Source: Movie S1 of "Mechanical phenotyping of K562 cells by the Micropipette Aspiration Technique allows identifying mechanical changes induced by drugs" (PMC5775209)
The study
The authors hold single suspended cells of the human K562 erythroleukemic line at the mouth of a glass micropipette, apply a sudden suction step and film the response. They compare untreated cells with cells incubated for different times in OTC, a veterinary oxytetracycline formulation, to ask whether the drug affects cell mechanics.

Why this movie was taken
It is an example of a control cell, not exposed to OTC, subjected to a pressure jump of 30 Pa. Single view, differential interference contrast (DIC), with no fluorescent marker; grey levels are optical contrast, not a reporter. The cell is on the left and the pipette enters from the right; the part of the cell inside the pipette is called the protrusion. Frames are 1 s apart; playback is accelerated. The frame at which pressure is applied is not stated. No scale bar is seen in the frames supplied; pipettes in the study have an internal diameter of about 5–10 µm.

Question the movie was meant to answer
How does the position of the protrusion inside the pipette behave over time in an untreated cell subjected to a pressure jump?

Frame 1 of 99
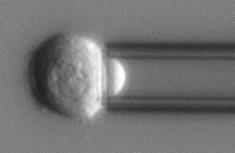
This K562 cell is a rounded, non-adherent leukemic cell held against the pipette mouth, with a small part of its surface drawn inside. Under its plasma membrane lies the cortex, a thin actin mesh that myosin II pulls taut and that continually turns over. Cortical tension and cytoplasmic pressure normally keep such cells round, while membrane folds supply spare surface for deformation. Suction pits the pressure difference against this tension and against the viscoelastic resistance of cortex and cytoplasm. A passive material should advance quickly and then creep or stop. A living cortex can also contract, reinforce itself or detach from the membrane, so the protrusion's position over time reports both passive mechanics and motor activity.

The cell is already sealed and slightly aspirated: a smooth cap spans the bore and reaches in by about one pipette radius, close to a hemisphere. In simple liquid-drop models, that is the shape beyond which further suction is no longer balanced by rising curvature. The body outside, about twice as wide as the bore, remains round except where it flattens against the rim, and its granular cytoplasm looks intact, with no visible blebs. One frame cannot show whether the 30 Pa step has begun or whether the cap is moving.

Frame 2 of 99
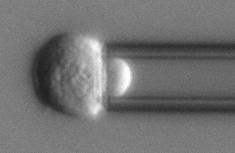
The cell is yielding to suction: in one second its cap moves roughly 15% of the bore diameter deeper, about 1 µm for pipettes of this size. It now reaches about 1.3 pipette radii, past the hemisphere. The body shortens along the pipette axis as its rear moves toward the mouth, its front presses flatter against the rim, and the cytoplasmic granules rearrange. The whole cell is therefore deforming to feed the protrusion, rather than membrane alone being pulled in.

This fits the early viscoelastic response to a pressure step. The cortex stretches and bends at the mouth while cytoplasm is driven inward, and membrane folds probably open to supply the extra surface. The smooth, bore-filling cap shows no separate bulge that would suggest membrane detaching from the cortex, although DIC cannot show the actin itself. The suction has probably just begun to act, but two frames cannot separate elastic stretch from sustained flow, and nothing yet requires myosin activity.

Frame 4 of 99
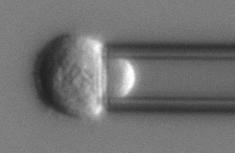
The cell keeps flowing into the pipette, but more slowly. After about 15% of a bore diameter in the first second, its cap gains only about 6% and then about 4% in the next two, reaching roughly 1.4 to 1.5 pipette radii. The cap stays round while a short cylinder of cytoplasm lengthens behind it. Its curvature is therefore no longer rising, and the slowing probably comes from resistance within the cell: the cortex being stretched and bent at the rim, and viscous cytoplasm being squeezed through the mouth.

The body feeds this advance, as its rear moves slightly toward the pipette and the granules shift relative to one another. A fast jump followed by slower creep is what a passive viscoelastic cell would show. Early cortical contraction could also brake the cap, but nothing has pulled back, so myosin activity is not needed yet. The smooth, bore-filling cap still gives no sign of blebbing.

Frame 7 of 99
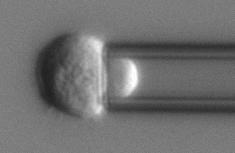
The cell has settled into a slow creep. Its cap gains only about 2–3% of a bore diameter per second, about 7% in all, and reaches roughly 1.5 pipette radii. The rear of the body moves toward the mouth by a similar distance, so the whole cell still feeds the protrusion.

The advance continues without a plateau, so an elastic stretch that had already come to balance does not explain it. Something in the cell is flowing. Cortical actin in other cells is replaced over tens of seconds, so much of the original mesh probably remains. The creep more likely reflects cross-linkers letting go, filaments sliding and viscous cytoplasm passing the rim. The protrusion looks smoother than the granular body, perhaps because the nucleus and larger organelles stay outside, but DIC cannot identify them. With no retraction or bleb, passive creep still suffices, although contraction may be building unseen.

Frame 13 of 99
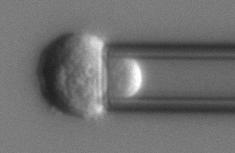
The cell keeps creeping inward without settling, so its cortex and cytoplasm are still giving way under the load. The cap gains about 10% of a bore diameter in six seconds, roughly 1.6% per second, and reaches about 1.7 pipette radii. That is about a third slower than over the previous three seconds, and the rate also falls within the interval, from about 1.8 to 1.4% per second, with no halt or reversal. The rear of the body moves about 0.6 times as far as the cap, more than expected if a wider body simply empties into a narrower tube, so the body is probably also settling against the rim. The granules keep rearranging.

The steady loss of speed fits viscoelastic material that keeps relaxing, with filaments sliding and cross-linkers letting go, better than a simple viscous flow at constant rate. Actin turnover may start to contribute as new mesh replaces strained mesh. Myosin could be adding resistance, but a gentle slowing cannot distinguish that from passive friction. The cap fills the bore with no visible bleb, so membrane and cortex have probably advanced together.

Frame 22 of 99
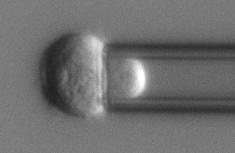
The cell is still creeping inward, and its creep keeps slowing smoothly. The cap gains about 9% of a bore diameter in nine seconds, roughly 1% per second against 1.6% before, and reaches about 1.9 pipette radii. It advances without retracting, while the rear of the body continues toward the mouth and the granules rearrange.

If the suction is constant, a simple drop with fixed tension and viscosity would flow at a more nearly constant rate, so something beyond simple viscous flow sets the pace. Cytoskeletal bonds that release over a wide range of times would give such a decline without any new resistance; a longer cylinder dragging on the glass, or a cortical mesh stiffening as it stretches, could add to it. About twenty seconds is probably also long enough for some actin to be replaced and myosin II recruited to strained cortex, so active reinforcement is possible, but nothing here marks its onset. Only a stop or retraction under maintained suction would favour contraction clearly. The cap remains smooth and bore-filling, with no visible bleb.

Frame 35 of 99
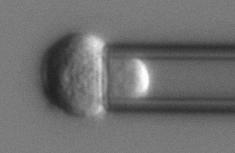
The cell is still yielding, ever more slowly. Its cap gains about 9% of a bore diameter in thirteen seconds, roughly 0.7% per second against 1% before, and reaches about 2.1 pipette radii. It keeps moving forward without a clear stop or retraction, and the rear of the body follows by a smaller amount.

Since the first seconds the rate has fallen gradually, as in the power-law behaviour reported for many cell types (PMC7576174), which can be read as cytoskeletal bonds releasing over a wide range of times: weak links first, stubborn ones later. Actin turnover has probably replaced part of the original mesh by now, and myosin-driven reinforcement could be hidden within this decline, but no switch in behaviour marks its onset.

The cap now looks slightly tilted. The side that lags gains about 7% of a bore diameter near its wall while the opposite side gains about 11%, perhaps because cortex or wall drag is uneven. The front stays smooth and bore-filling, with no visible bleb.

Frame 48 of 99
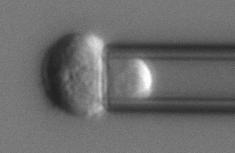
The cell is still creeping inward, but more slowly, and its protrusion is becoming lopsided. The cap gains about 6% of a bore diameter in thirteen seconds, roughly 0.45% per second against 0.7% before, and reaches about 2.2 pipette radii without retracting. The rear of the body hardly moves, as expected when so little cytoplasm leaves a wider body.

The slight tilt noted earlier has persisted and grown: the cap gains about 9% of a bore diameter near the leading wall and only about 3% near the other, so its front now slopes back by a tenth of the bore. Suction pulls evenly across the bore, so the cell's resistance is probably uneven, with a softer or thinner cortex on the leading side, or more wall drag or local actin-myosin reinforcement on the lagging side. DIC cannot separate these. A side that is held back would also slow the whole cap, and this drop is somewhat larger than the earlier creep would predict. Any contraction is not yet strong enough to stop the advance. The leading side remains smooth, without a distinct bleb.

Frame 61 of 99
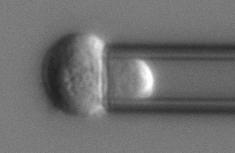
The cell still creeps inward, a little more slowly again. Its cap adds about 4–5% of a bore diameter in thirteen seconds, roughly 0.36% per second against 0.45% before, and reaches about 2.3 pipette radii. The motion is even throughout, with no pause or retraction, and the rear of the body moves only slightly.

This is slower than the creep of the first half-minute would predict, so some extra resistance may be acting while the cap is lopsided. Wall drag or a stiff patch on the lagging side could hold the front back; myosin II recruitment, cortical thickening or a stretched mesh running out of slack are alternatives if suction is steady. About a minute probably allows much of the cortex to be rebuilt, so active reinforcement is plausible, but unproven without retraction.

The cap's tilt persists, but it has stopped growing by the end: the lagging side gains about as much as the leading side over the whole interval, and the blunt leading side is rounder. The lopsidedness is therefore not running away as it would if a weak cortical patch were failing or blebbing.

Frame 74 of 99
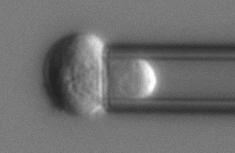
The cell is yielding faster again. Its cap gains about 6–7% of a bore diameter in thirteen seconds, roughly 0.5% per second against 0.36% before, and reaches about 2.4 pipette radii without retracting. Most of the gain comes in the first seven seconds, at about 0.6% per second. The rear of the body edges toward the mouth and the granules rearrange, so cytoplasm is still feeding the protrusion.

The cap is becoming more symmetric over the same seconds. Its lagging side moves forward by about 7% of a bore diameter while the leading side gains only about 1% near its wall, so the front becomes rounder and more pointed. A local drag or stiff patch on the lagging side that has let go would explain both the faster advance and the rounding, with cortical tension smoothing the surface; cortex rebuilt on the leading side could also contribute, but DIC cannot tell. A small change in suction could also speed the cap. Beside the rim on the leading side, the body's surface now shows a sharper ridge, perhaps a fold where it is pressed on the glass. There is no distinct bleb. Slow bond release and actin turnover still suffice, and renewed motion weakens the case for dominant myosin contraction.

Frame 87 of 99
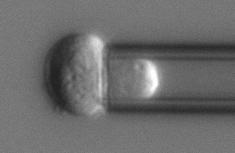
The cell is still creeping inward, slowly and with no sign of pulling back. Its cap gains about 5% of a bore diameter in thirteen seconds, roughly 0.4% per second, and reaches about 2.5 pipette radii. Most of this comes in the first seven seconds and less afterwards. The rear of the body shows no clear movement, although the granules keep rearranging. Slow bond release and actin turnover remain sufficient.

The lopsidedness has almost gone. The lagging side advances by about 10% of a bore diameter near its wall, twice as far as the centre, and draws level with the other side. The front is therefore blunter and a little angular, with its tip slightly off-axis. The uneven hold on this side has probably been released, whether it came from cortex or wall drag. A weak spot in the cortex giving way could also advance it, but the movement is gradual, without the sudden local step expected of a bleb.

A small granular structure now appears just behind the cap on this same side, where the cytoplasm had looked smooth. It is probably a vesicle or organelle carried in, turned into focus or uncovered as the cap's steep shading moves ahead of it, though a membrane fold or a local cortical thickening is possible.

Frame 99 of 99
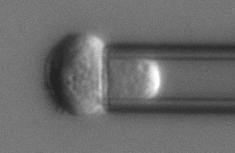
The cell ends the movie still creeping inward: its cap gains about 5% of a bore diameter in twelve seconds, roughly 0.4% per second and much as before, and reaches about 2.6–2.7 pipette radii. The advance is even to the last seconds, so no plateau is forming, and the rear of the body again edges toward the mouth. The granular structure behind the cap advances about 7% of a bore diameter, keeping pace with the front beside it, so it is probably an organelle or vesicle carried by the cytoplasm. Both sides of the front move forward together and slightly faster than the centre, leaving a blunter, nearly symmetric cap. The unevenness in cortex or wall drag was therefore passing rather than a lasting weak spot.

Over the whole record, this untreated cell jumps forward, then creeps at a rate that falls strongly in the first half-minute and only slightly afterwards, without visible retraction, blebbing or a lasting plateau. Slow bond release and actin turnover suffice. Myosin may add resistance, but within this time contraction never visibly overcomes the suction.

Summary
This K562 cell resists suction through a tense actin-myosin cortex and viscous, granular cytoplasm, while membrane folds probably supply spare surface. At the first frame (0 s), a near-hemispherical cap already reaches about one pipette radius inside. The cell then yields at once. Its cap advances about 14% of a bore diameter in the first second and reaches about 1.5 radii by 6 s, while the body shortens and flattens against the rim. Afterwards the cell creeps more slowly, to about 2.1 radii at 34 s, 2.3 at 60 s and 2.6–2.7 at 98 s. Just over a third of the total advance occurs in the first 6 s. From about 35 to 60 s the creep runs below its earlier trend while the cap is lopsided; it then quickens for some seconds as the lagging side catches up, and ends near 0.4% of a bore diameter per second.

The early jump fits elastic stretch with fast flow. The long creep fits cytoskeletal bonds releasing over many timescales, probably helped by actin turnover. No stall, retraction or bleb appears. Myosin may add resistance, but nothing here requires it.

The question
In this untreated cell, the protrusion advances quickly and then keeps creeping inward at a broadly declining rate, with no visible retraction or plateau. For this one cell over 98 s, the movie answers clearly. Frames 1–7 show the fast advance and frames 7, 35, 61 and 99 the slow creep; frames 61–69 show a modest speeding up. Drug-exposed cells filmed the same way show large forward steps with slow retractions, or oscillations, so such behaviour would have been seen here.

It answers only partly what this means mechanically. The frames contain no pressure trace and do not mark the step, so constant suction is assumed. Passive creep suffices, but hidden contraction cannot be excluded. One control cannot show how OTC acts, or whether retraction would begin later.

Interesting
First, the advance from frame 1 grows roughly as time to the power 0.35–0.4, if suction began there. This suggests cytoskeletal bonds with a broad range of lifetimes rather than one viscosity. I am moderately confident, because the exponent depends on when suction began and the middle of the record departs from a single power. Fitting many cells with recorded pressure, with and without blebbistatin or latrunculin, would test it.

Second, in the first 12 s the cell's rear moves about 0.6 times as far as its cap, more than the roughly one quarter expected from simple volume transfer; later the ratio is nearer 0.3. The cell may be seating forward on the rim or widening out of view; water loss is less likely. My confidence is low. Three-dimensional imaging with a volume dye would separate these.

Third, the cap tilts from about frame 30, is most lopsided near frame 54, and is level again by frame 87. The tilt grows while creep is slower than its trend, and the cap moves faster as the tilt begins to ease, as if a local hold by stiff cortex or wall drag had let go. A granular structure, probably an organelle, appears behind the catching-up side from about frame 80. The shape change is clear, its cause is not. LifeAct, myosin and organelle labels, with pipettes of different coatings, would test this.

